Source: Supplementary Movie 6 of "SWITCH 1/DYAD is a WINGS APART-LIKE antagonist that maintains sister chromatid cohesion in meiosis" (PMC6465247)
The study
The authors examine how cohesin, the ring complex that holds sister chromatids together, is regulated in meiosis of Arabidopsis thaliana, and what the meiotic protein SWI1 and its phosphorylation have to do with it.

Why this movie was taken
It films male meiocytes in an anther of an otherwise wild-type plant that also carries SWI1-13A, a SWI1 version in which all 13 predicted CDK phosphorylation sites are mutated so they cannot be phosphorylated. Green is REC8-GFP, a functional reporter of the meiotic cohesin subunit REC8. (The movie list calls the line SWI1-13A-GFP; the main text says an untagged SWI1-13A was used with REC8-GFP.) Single panel, live confocal imaging. It is stated to start at early leptotene; the printed clock runs from -2040 to 0 min, and in the paper's quantification time 0 is metaphase I. The 69 frames imply about 30 min per frame, although the listing says 15 min scans. Scale bar 10 µm. Supplementary Movie 5 is the wild-type counterpart.

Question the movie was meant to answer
How do the amount and distribution of REC8-GFP in male meiocytes change over time when SWI1 cannot be phosphorylated at these sites?

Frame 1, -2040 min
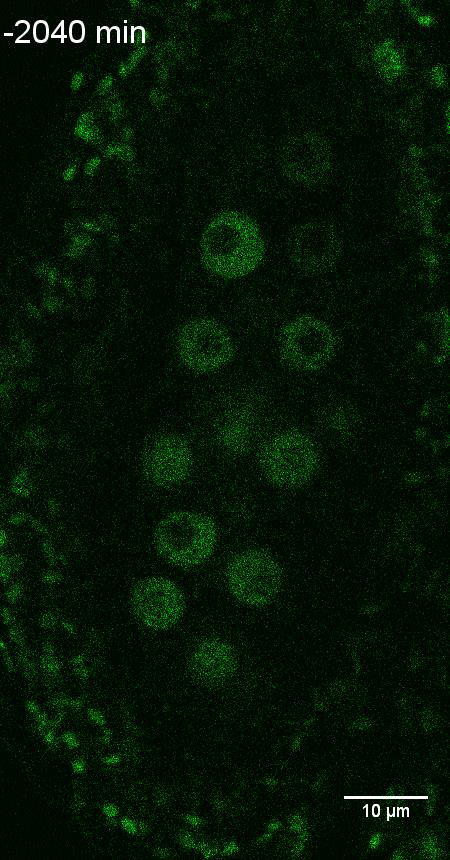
The meiocytes fill the centre of this anther lobe and are entering meiosis with REC8 already in their nuclei. REC8 is the kleisin subunit that closes the meiotic cohesin ring; these rings hold sister chromatids together and help build the chromosome axes needed for pairing and recombination. In many organisms, WAPL opens some rings during prophase I, before separase cleaves REC8 on the arms at anaphase I, while centromeric REC8 is protected until meiosis II. SWI1 is thought to shield early cohesin from WAPL, and CDK phosphorylation to end that protection. If so, SWI1-13A should persist and keep more REC8 on chromosomes late in prophase, the prediction tested here against the wild type.

At this point, REC8-GFP fills round nuclei about 7 µm across and is scarce in the cytoplasm. It spares the nucleolus, the dark hollow in several nuclei; those lacking one are probably sectioned above or below it, and the faintest lie partly out of focus. The signal is grainy, with no resolvable threads, consistent with early leptotene before axes condense, although noise could hide fine ones, and bound and free REC8 cannot be separated. The small bright bodies in the surrounding anther wall are probably autofluorescent plastids, not REC8.

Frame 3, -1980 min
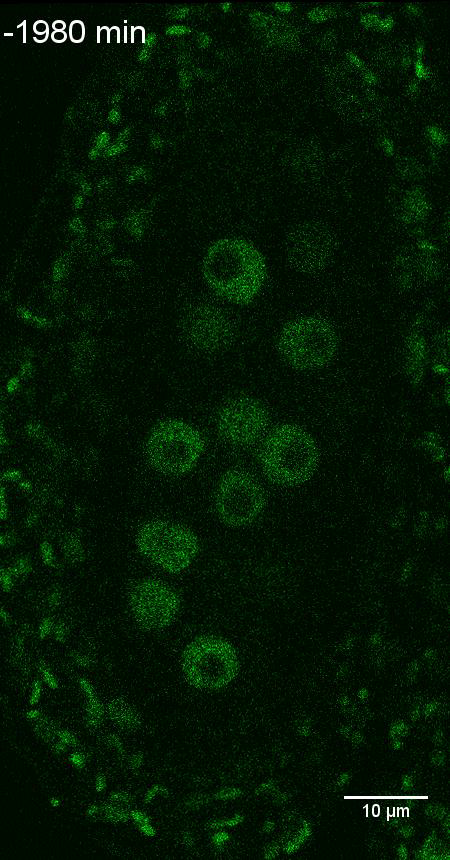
The meiocytes stay in early leptotene over this hour, with no visible step in REC8 loading or loss. REC8-GFP is still grainy and nuclear, with no threads, and the brightest nuclei keep about the same intensity. Cohesin is probably already on the replicated chromatin, while axis proteins have yet to compact it into lines thick enough to resolve.

Individual nuclei do change, but in opposite directions: the one at the base of the lobe brightens and now shows a nucleolus, while one in the upper half fades and loses its hollow. Such unsynchronised changes fit nuclei shifting through the focal plane, and support the earlier reading that every nucleus has a nucleolus that some sections miss.

In the uppermost bright nucleus the nucleolus lies off-centre, leaving REC8 in a crescent. Arabidopsis meiocytes are known to move the nucleolus to the nuclear edge in leptotene, but most nucleoli here are still fairly central. No effect of SWI1-13A would be expected yet, since wild-type SWI1 should also be protecting cohesin at this stage.

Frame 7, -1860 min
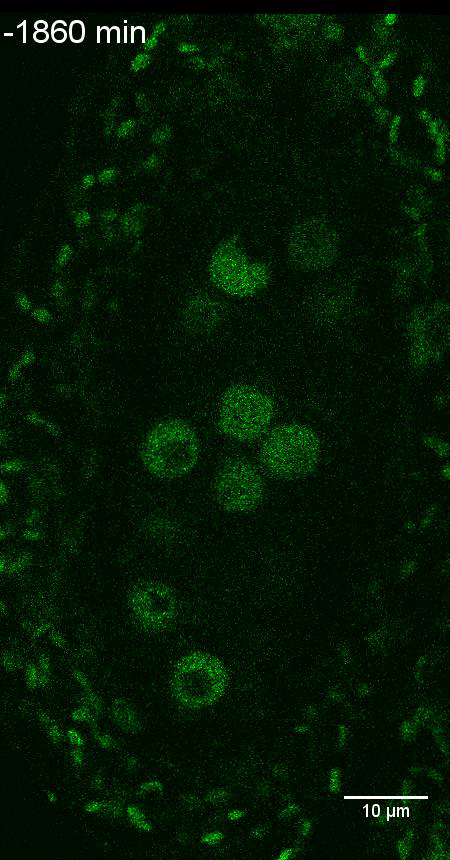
The meiocytes remain in leptotene, still adding a little REC8 while the nucleolus in at least one of them takes up a position against the nuclear edge. In the uppermost bright nucleus, the nucleolus was already off-centre but still ringed by REC8; now the REC8-filled chromatin has an open notch, as expected if the nucleolus abuts the envelope with almost no cohesin-bearing chromatin between them. The notch lasted at least 30 min, so it is more than noise, though a turn of the nucleus or a different section could also expose it. Nucleoli in the lowest nuclei are still enclosed by REC8, so the cells are not strictly in step or are cut at different angles.

REC8 in the brightest nuclei is about a sixth denser than at -1980 min, a small gain that could be continued loading or better focus. The nucleus missing from the left of the group was bright 30 min earlier, so it has most likely left the focal plane rather than shed its cohesin. The signal is still grainy, without resolvable axes, and no SWI1-13A effect can be judged yet.

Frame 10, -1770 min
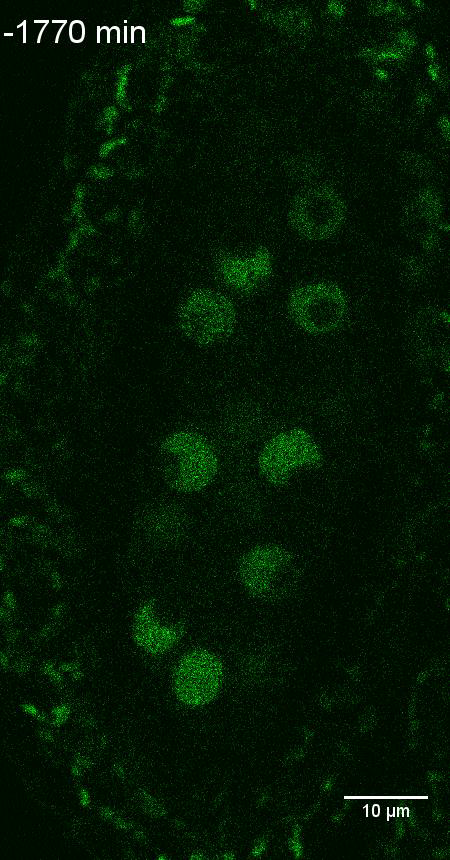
The meiocytes are progressing through leptotene, and the off-centre nucleolus is now seen in several of them. At least four nuclei, including both in the middle of the lobe and one near the base, show REC8-filled chromatin as a notched disc or crescent, and the uppermost has kept its notch for 90 min. The notches open in different directions, so each nucleus has probably moved its nucleolus against its own envelope, without a shared direction across the lobe.

The pace is hard to read: the nucleus near the base went from ring to notch in 30 min, which could be nucleolar movement or a new section. Focus clearly shifted, as two central nuclei faded out while two ringed ones sharpened toward the upper end of the lobe. Those rings may be less advanced or cut differently.

REC8 stays nuclear and grainy, without resolved axes, and is about a tenth denser in the brightest nuclei than at -1860 min, so slow accumulation probably continues. SWI1-13A therefore does not visibly block this early nuclear reorganisation, and cohesin removal remains untested.

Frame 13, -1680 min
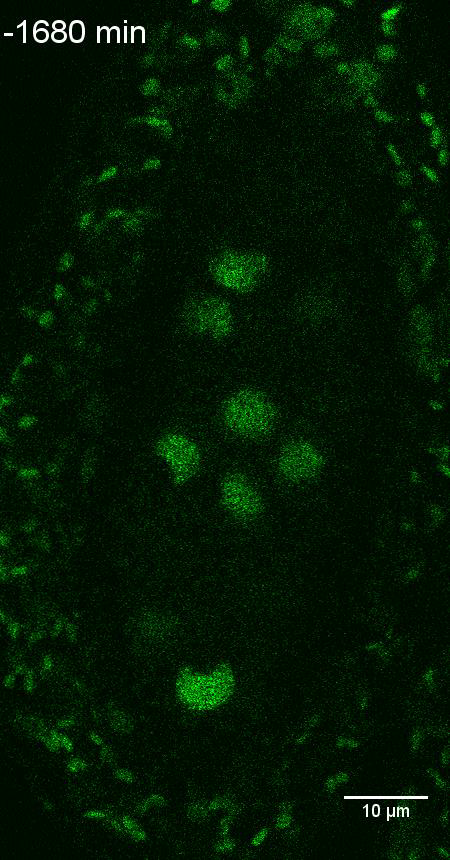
The meiocytes continue through leptotene with their nucleoli peripheral, and their REC8 is now clearly increasing. Over 90 min the basal nucleus becomes about half again as bright per unit of chromatin and others gain some too, while the wall plastids change little. Depth hides nuclei but would not make the brightest brighter than any seen before, so REC8 is probably still being made and loaded; chromatin compacting around the displaced nucleolus may add to it. A gain at this stage is known in wild-type meiocytes, where diffuse nuclear REC8 accumulates before threads form (PMC6559805).

No closed ring of REC8 around a nucleolus is left in this section. The lower of the two ringed nuclei opened into a notched crescent within 30 min, then faded as it left focus, so the ring was weak evidence that this cell lagged.

Notches also come and go. The nucleus at the base went from a full disc to a deep notch over the last hour, its neighbour lost its notch and then dropped out of focus, and the left middle nucleus's notch disappeared and reopened on another side. Nucleoli may be moving along the envelope or nuclei turning in their cells, though drift contributes; four nuclei now crowd the middle, some newly in focus. REC8 remains grainy, without resolved axes.

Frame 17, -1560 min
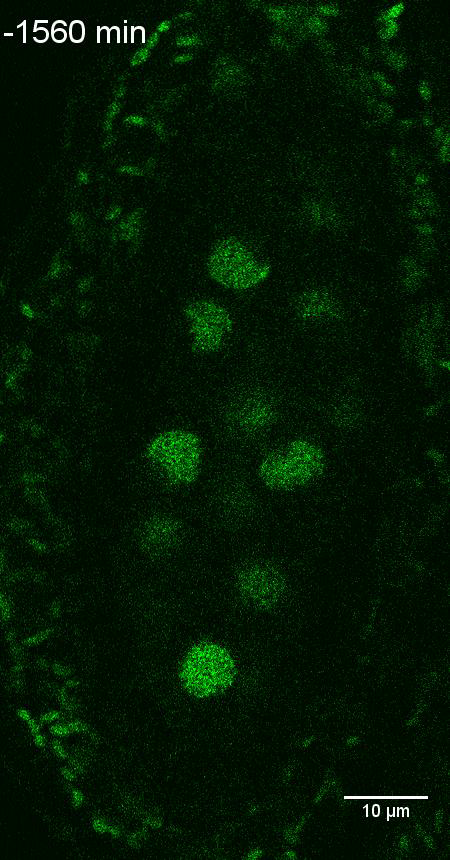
The meiocytes are still in leptotene, holding REC8 on chromatin that stays grainy and without resolvable axes, and the basal nucleus is probably turning or moving its nucleolus along the envelope. Its notch, which faced the top of the lobe, becomes shallow and then reappears as a flattened shoulder on the upper right by -1590 min, while the wall cells around the lobe hardly change. That makes a simple focus shift a less complete explanation, although a small tilt or depth change of this one nucleus would look similar.

The last 30 min differ: the wall pattern changes too, central nuclei fade and others appear faintly, so the anther has shifted relative to the section. The basal nucleus's full disc therefore probably means a cut missing the nucleolus, not its return to the centre. Other nuclei, including the uppermost, remain notched.

The basal nucleus stays as bright as before, giving no sign of cohesin loss. SWI1-13A's effect on later removal remains untested.

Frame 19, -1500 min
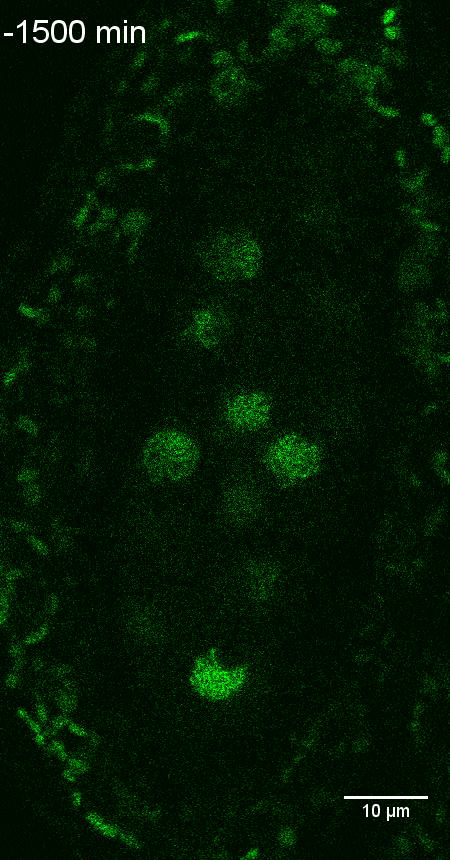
The meiocytes remain in leptotene with their REC8 retained, and the basal one again shows its nucleolus at the nuclear edge. Its chromatin is still a nearly full disc at -1530 min, then has a deep, open notch 30 min later, with a narrow horn of REC8 along one side that is probably chromatin flanking the nucleolus. This supports the earlier reading that the full disc was a cut missing the nucleolus. The wall pattern shifts too, so a new section may explain the return as well as nuclear rotation does.

The uppermost nucleus and its neighbour dim while one in the middle of the lobe brightens and the basal one stays bright. Such opposing changes point to depth rather than cohesin release, though dimming alone could not exclude it.

The two flanking middle nuclei look slightly coarser in texture, perhaps the first sign of chromatin gathering into axes, but no continuous thread stands clear of the noise. Late-prophase cohesin removal, where SWI1-13A should matter, is still ahead.

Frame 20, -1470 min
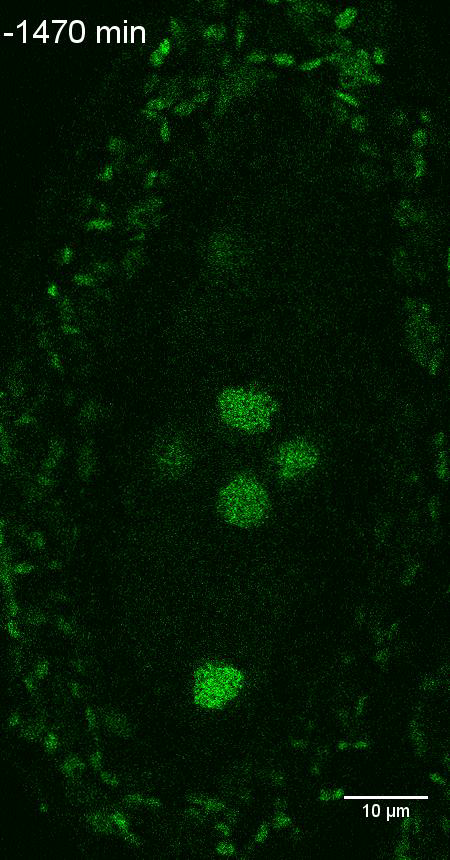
The meiocytes show no real change in meiotic stage or cohesin over these 30 min; the anther has moved in depth, so the section now cuts a different set of nuclei. The wall plastids are rearranged all round the lobe. Meanwhile the upper middle nucleus widens and brightens, and the one below it goes from a faint haze to a full REC8 disc. The left one shrinks to a dim patch, probably its cap, and the two upper nuclei almost vanish. REC8 release would not brighten some nuclei as others dim, nor move wall cells.

The basal nucleus loses its notch and horn and is again a nearly full disc. Because this coincides with a shift of the whole anther, it favours a cut missing the nucleolus over rotation.

The slightly coarser texture noted in the flanking nuclei finds no support: the left is too faint to judge, and the right and newly focused nuclei are grainy. The nuclei in focus keep strong REC8, as expected in leptotene with or without SWI1-13A.

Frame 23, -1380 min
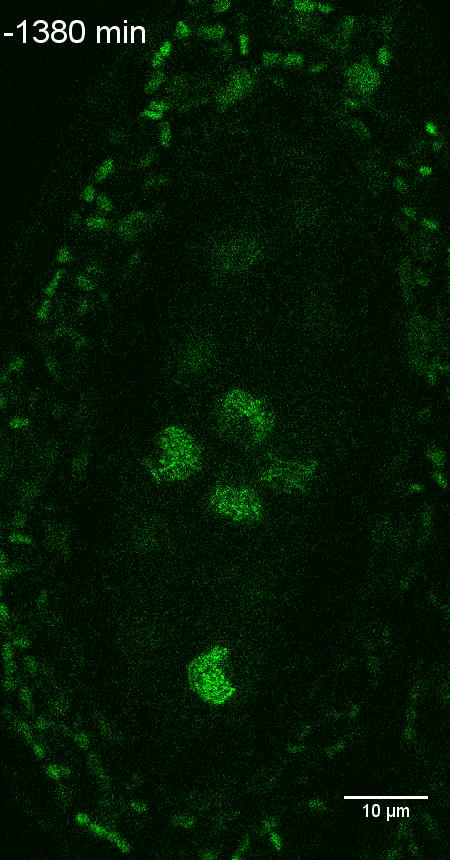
The meiocytes are probably beginning to gather their REC8-bearing chromatin into axes, as expected from mid to late leptotene. At -1380 min the left middle nucleus shows short curved streaks, the right one looks like loose strands with dark gaps, and the basal nucleus has a line of REC8 along its curved outer edge. At -1410 min the same nuclei were still mostly grainy. This is firmer than the coarsening I withdrew earlier because several nuclei show it, but it rests on one frame in a new section, and no thread can be followed far.

The basal nucleus goes from a disc to a wide crescent, open toward the lobe's right side for at least 30 min, consistent with a nucleolus still at the envelope. As the left nucleus brightens, the right and lower middle ones dim, which fits continuing depth drift. The basal nucleus stays bright, so cohesin is being rearranged rather than lost, and SWI1-13A does not visibly prevent this.

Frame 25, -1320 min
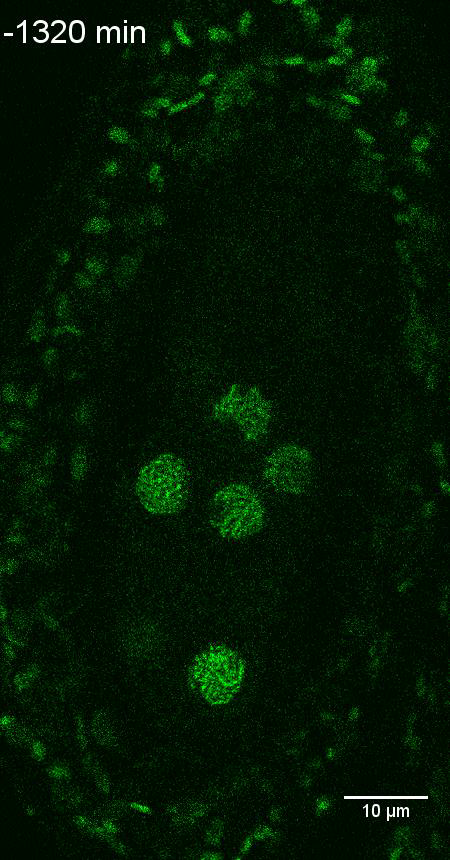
The meiocytes are now drawing their REC8-bearing chromatin into thread-like axes, which strengthens the tentative reading from the last note. The streaks were less distinct at -1350 min, but by -1320 min the basal nucleus contains curved lines of REC8 with dark gaps and the lower middle one has several roughly parallel strands. This persists in a different section, so noise is a weaker explanation. Such threads fit late leptotene, perhaps near zygotene, but pairing cannot be judged.

The nuclei also seem to turn or shift inside their cells. Between -1380 and -1350 min the basal crescent fills to a disc, the uppermost of the middle group loses its hollow and the right one becomes a bent bar, while the wall hardly changes; small depth shifts could contribute. The wall does rearrange by -1320 min, so the later rounding of the left and right nuclei may only be a new section.

REC8 stays strong in the best-focused nuclei, so there is still no sign of cohesin removal.

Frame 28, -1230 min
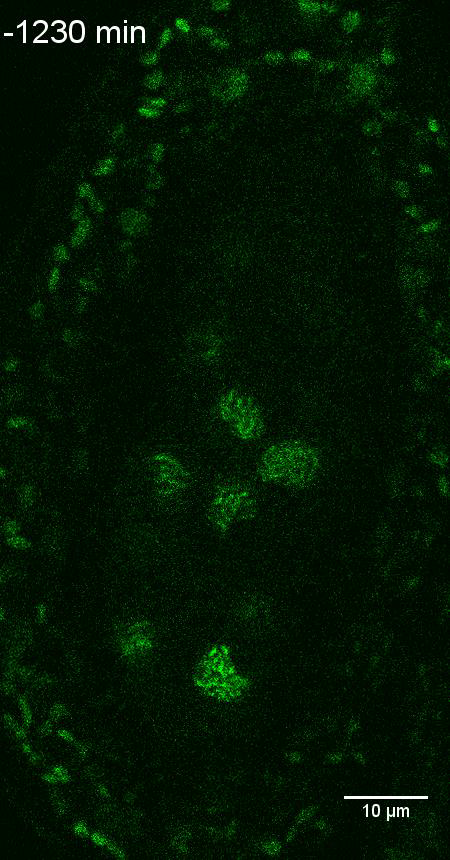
The meiocytes are condensing their REC8-bearing chromatin further into axes, and in several of them it now fills only part of the nuclear outline. At -1260 min the lower middle nucleus resolves into thick strands and bright spots, and by -1230 min the basal nucleus has coarse strands separated by dark gaps. This fits late leptotene moving toward zygotene, though pairing remains unresolvable.

The wall alternates between two arrangements, so like sections can be compared. The basal nucleus goes from disc to crescent between -1320 and -1260 min, and from disc to ragged wedge between -1290 and -1230 min. A changed section alone is therefore a weaker explanation; the nucleus has probably turned, or its chromatin gathered beside the nucleolus. The right nucleus does the reverse, filling its notch by -1230 min, which favours turning there, although meiocytes could shift independently of the wall.

The left nucleus fades as another appears near the base, so depth probably contributes. The basal nucleus keeps bright threads, but average nuclear REC8 is about a seventh lower at -1230 than at -1290 min in the like section. That is too small to separate cohesin removal from changed orientation, depth or bleaching.

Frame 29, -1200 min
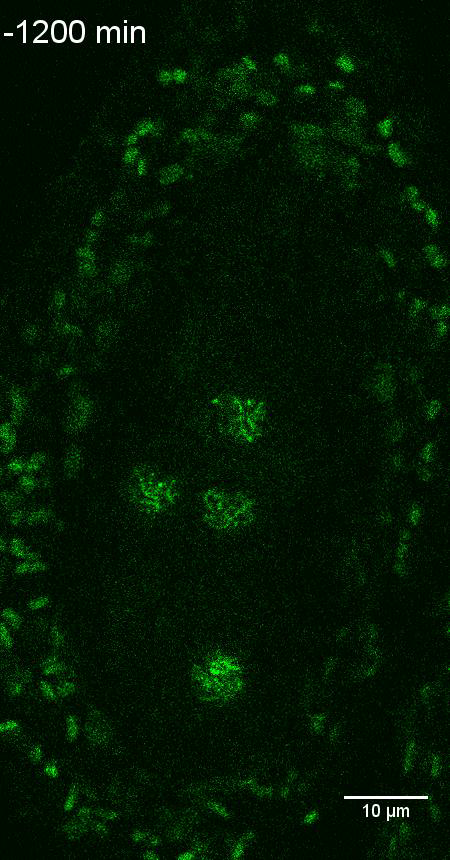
The meiocytes have carried axis formation further: REC8 now lies in distinct threads in at least three nuclei. The upper middle nucleus contains curved lines with dark gaps between them, the left one short bright strands and spots, and the lower middle one a loose mesh with a loop around a small hollow, either a bent axis or chromatin bordering the nucleolus. As these nuclei share the trait despite a new section, this is firmer evidence for late leptotene or early zygotene. Whether any thread is one axis or two paired ones cannot be told.

The whole wall pattern has changed, so the anther has shifted, and the right and lower left nuclei have most likely left the focal plane rather than lost cohesin. The basal nucleus is round again, with a bright knot of REC8 in a dimmer surround, so its earlier wedge may have been partly a matter of section. The darker gaps fit REC8 gathering onto axes; SWI1-13A does not visibly prevent this, and removal remains untested.

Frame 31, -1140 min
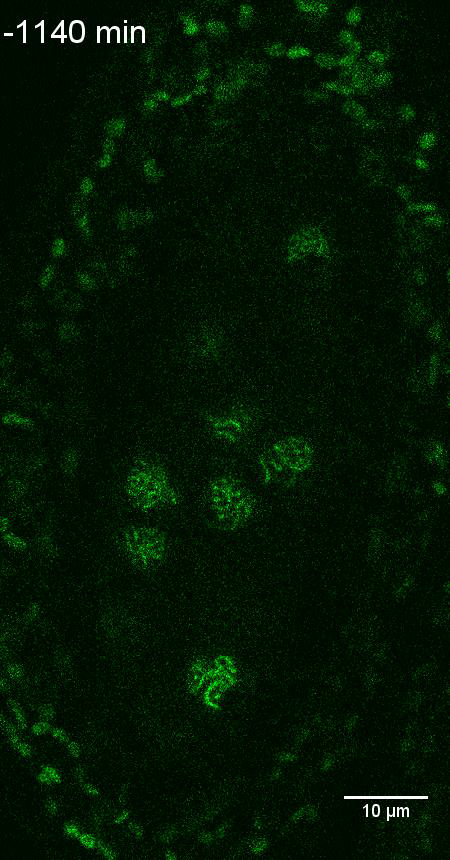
The meiocytes have now organised REC8 into long, continuous axes, most clearly in the basal nucleus. Its short strands and bright bar at -1170 min give way to thick, looping threads that can be followed for several micrometres by -1140 min. The left middle nucleus already showed a dense network of lines and dots at -1170 min, so this is not one cell's peculiarity. Late leptotene to zygotene is now the likely stage. The thicker threads could be homologous axes coming together, or single axes lying flat in the section. Two arcs in the upper middle nucleus run side by side roughly 1 µm apart, too far for synapsis, and may be aligned axes or chance neighbours.

The wall changes again by -1140 min as nuclei reappear at the right, lower left and top, supporting the earlier view that missing nuclei had left focus. The left nucleus's dimming is probably focal too. Strong threads in the basal nucleus show that REC8 remains on the axes; SWI1-13A's later effect is still untested.

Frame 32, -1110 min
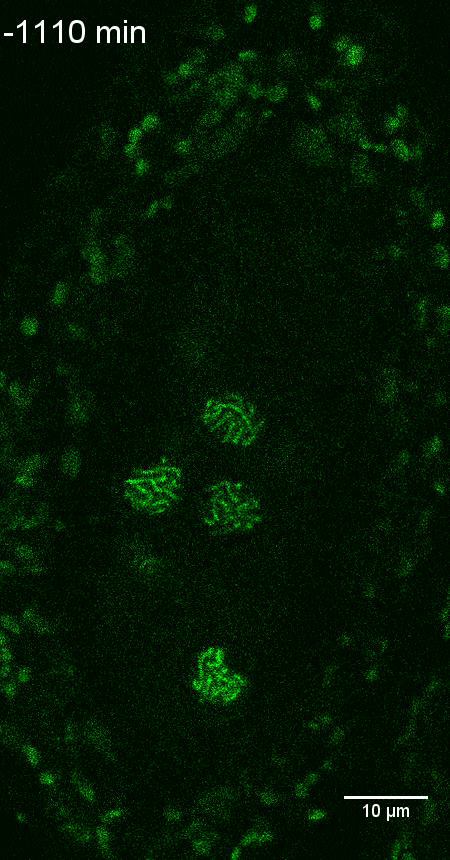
The meiocytes now share the long-axis organisation of REC8, so it no longer rests mainly on the basal cell. The left middle nucleus goes from a fine network to long, well-separated threads, some running for micrometres across the nucleus. The upper middle one is filled by roughly parallel curved lines, and the lower middle one has shorter strands. This fits late leptotene to zygotene, but the wall pattern has changed too, so better focus probably accounts for part of the sharpening within 30 min.

In the upper middle nucleus, several arcs lie about 1 µm apart, so the two side-by-side arcs of the last note may simply have been part of this general packing, not aligned homologues. Synapsed axes would be too close to separate here.

The basal nucleus shows a dense mesh with a notch, probably beside the nucleolus; its long loops have likely left the section. REC8 stays bright on threads, while the nuclei that vanished most likely went out of focus, so cohesin removal is still untested.

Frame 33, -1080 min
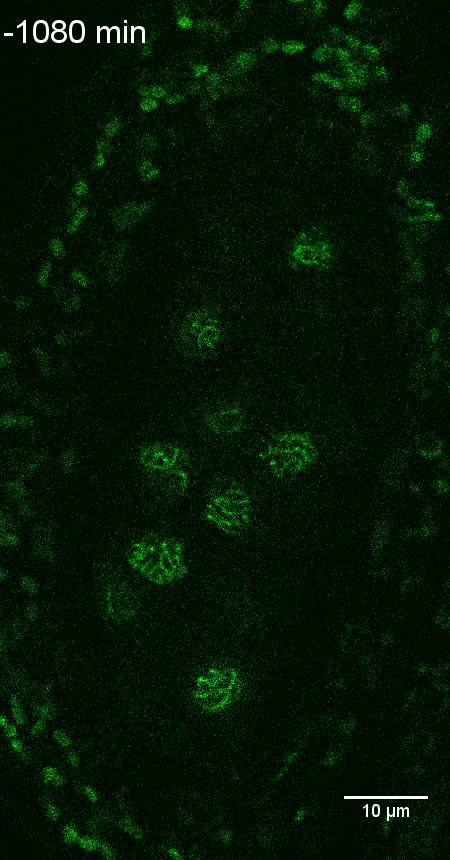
The meiocytes across the lobe now share axis-organised REC8: the section seen at -1140 min returns and brings back nuclei at the top and right of the group, and these also carry short threads and spots. The lower left nucleus, only a haze 30 min ago, appears as a dense mesh, while the upper middle one has shrunk to a faint oval, probably its cap. This is resampling, but it shows that the meiocytes are roughly in step, at late leptotene to zygotene.

In the left middle nucleus, REC8 chromatin is gathered into a compact mass with a thin arc running beside a dim area. The arc could be an axis skirting the nucleolus along the nuclear edge, or belong to a second nucleus overlapping it.

The basal nucleus shows parallel curved threads again. Compared with -1140 min, when the wall was cut in the same way, its REC8 signal is about a fifth lower and its brightest threads are dimmer too. This may be the start of a real decline, but one nucleus could have shifted inside the lobe, and bleaching would look similar.

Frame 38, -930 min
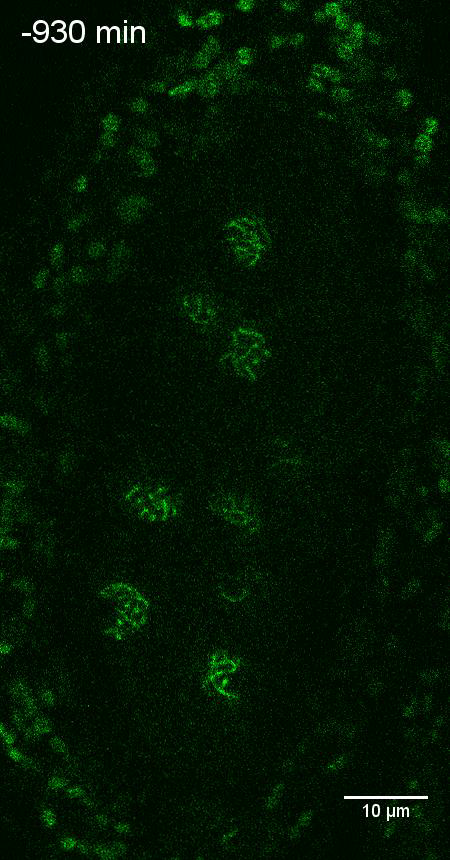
The meiocytes keep REC8 on long axes throughout these 150 min, probably in zygotene, perhaps nearing pachytene; whether the threads are synapsed still cannot be resolved. The basal nucleus shows bright looping threads from -1050 to -990 min, recovering some of its brightness, so its dimness at -1080 min was partly focal. It does not regain its earlier level, however. The wall stays in nearly the same arrangement from -1080 to -930 min, yet average nuclear REC8 slips by about a tenth, so a slow loss of cohesin or of fluorescence now looks likely. By -930 min the basal nucleus is cut as a narrow group of thick, bent strands.

Toward the left wall, the dense-mesh nucleus fades as its faint neighbour comes into view. At -960 min this neighbour has a thin arc of REC8 curving round a dark gap on one side; by -930 min it is a crescent open on the opposite side. The arc supports the idea of an axis skirting the nucleolus along the envelope. The wall hardly changes between these two frames, so chromatin or nucleolar movement is plausible, but other nuclei appear in the lobe at the same time and the meiocytes may have shifted within it. Arabidopsis chromosomes do move vigorously in zygotene and pachytene, but inside nuclei that were not seen to rotate (PMC11252379).

Bright threads persist in several nuclei, so SWI1-13A permits axis formation; whether it slows removal remains untested.

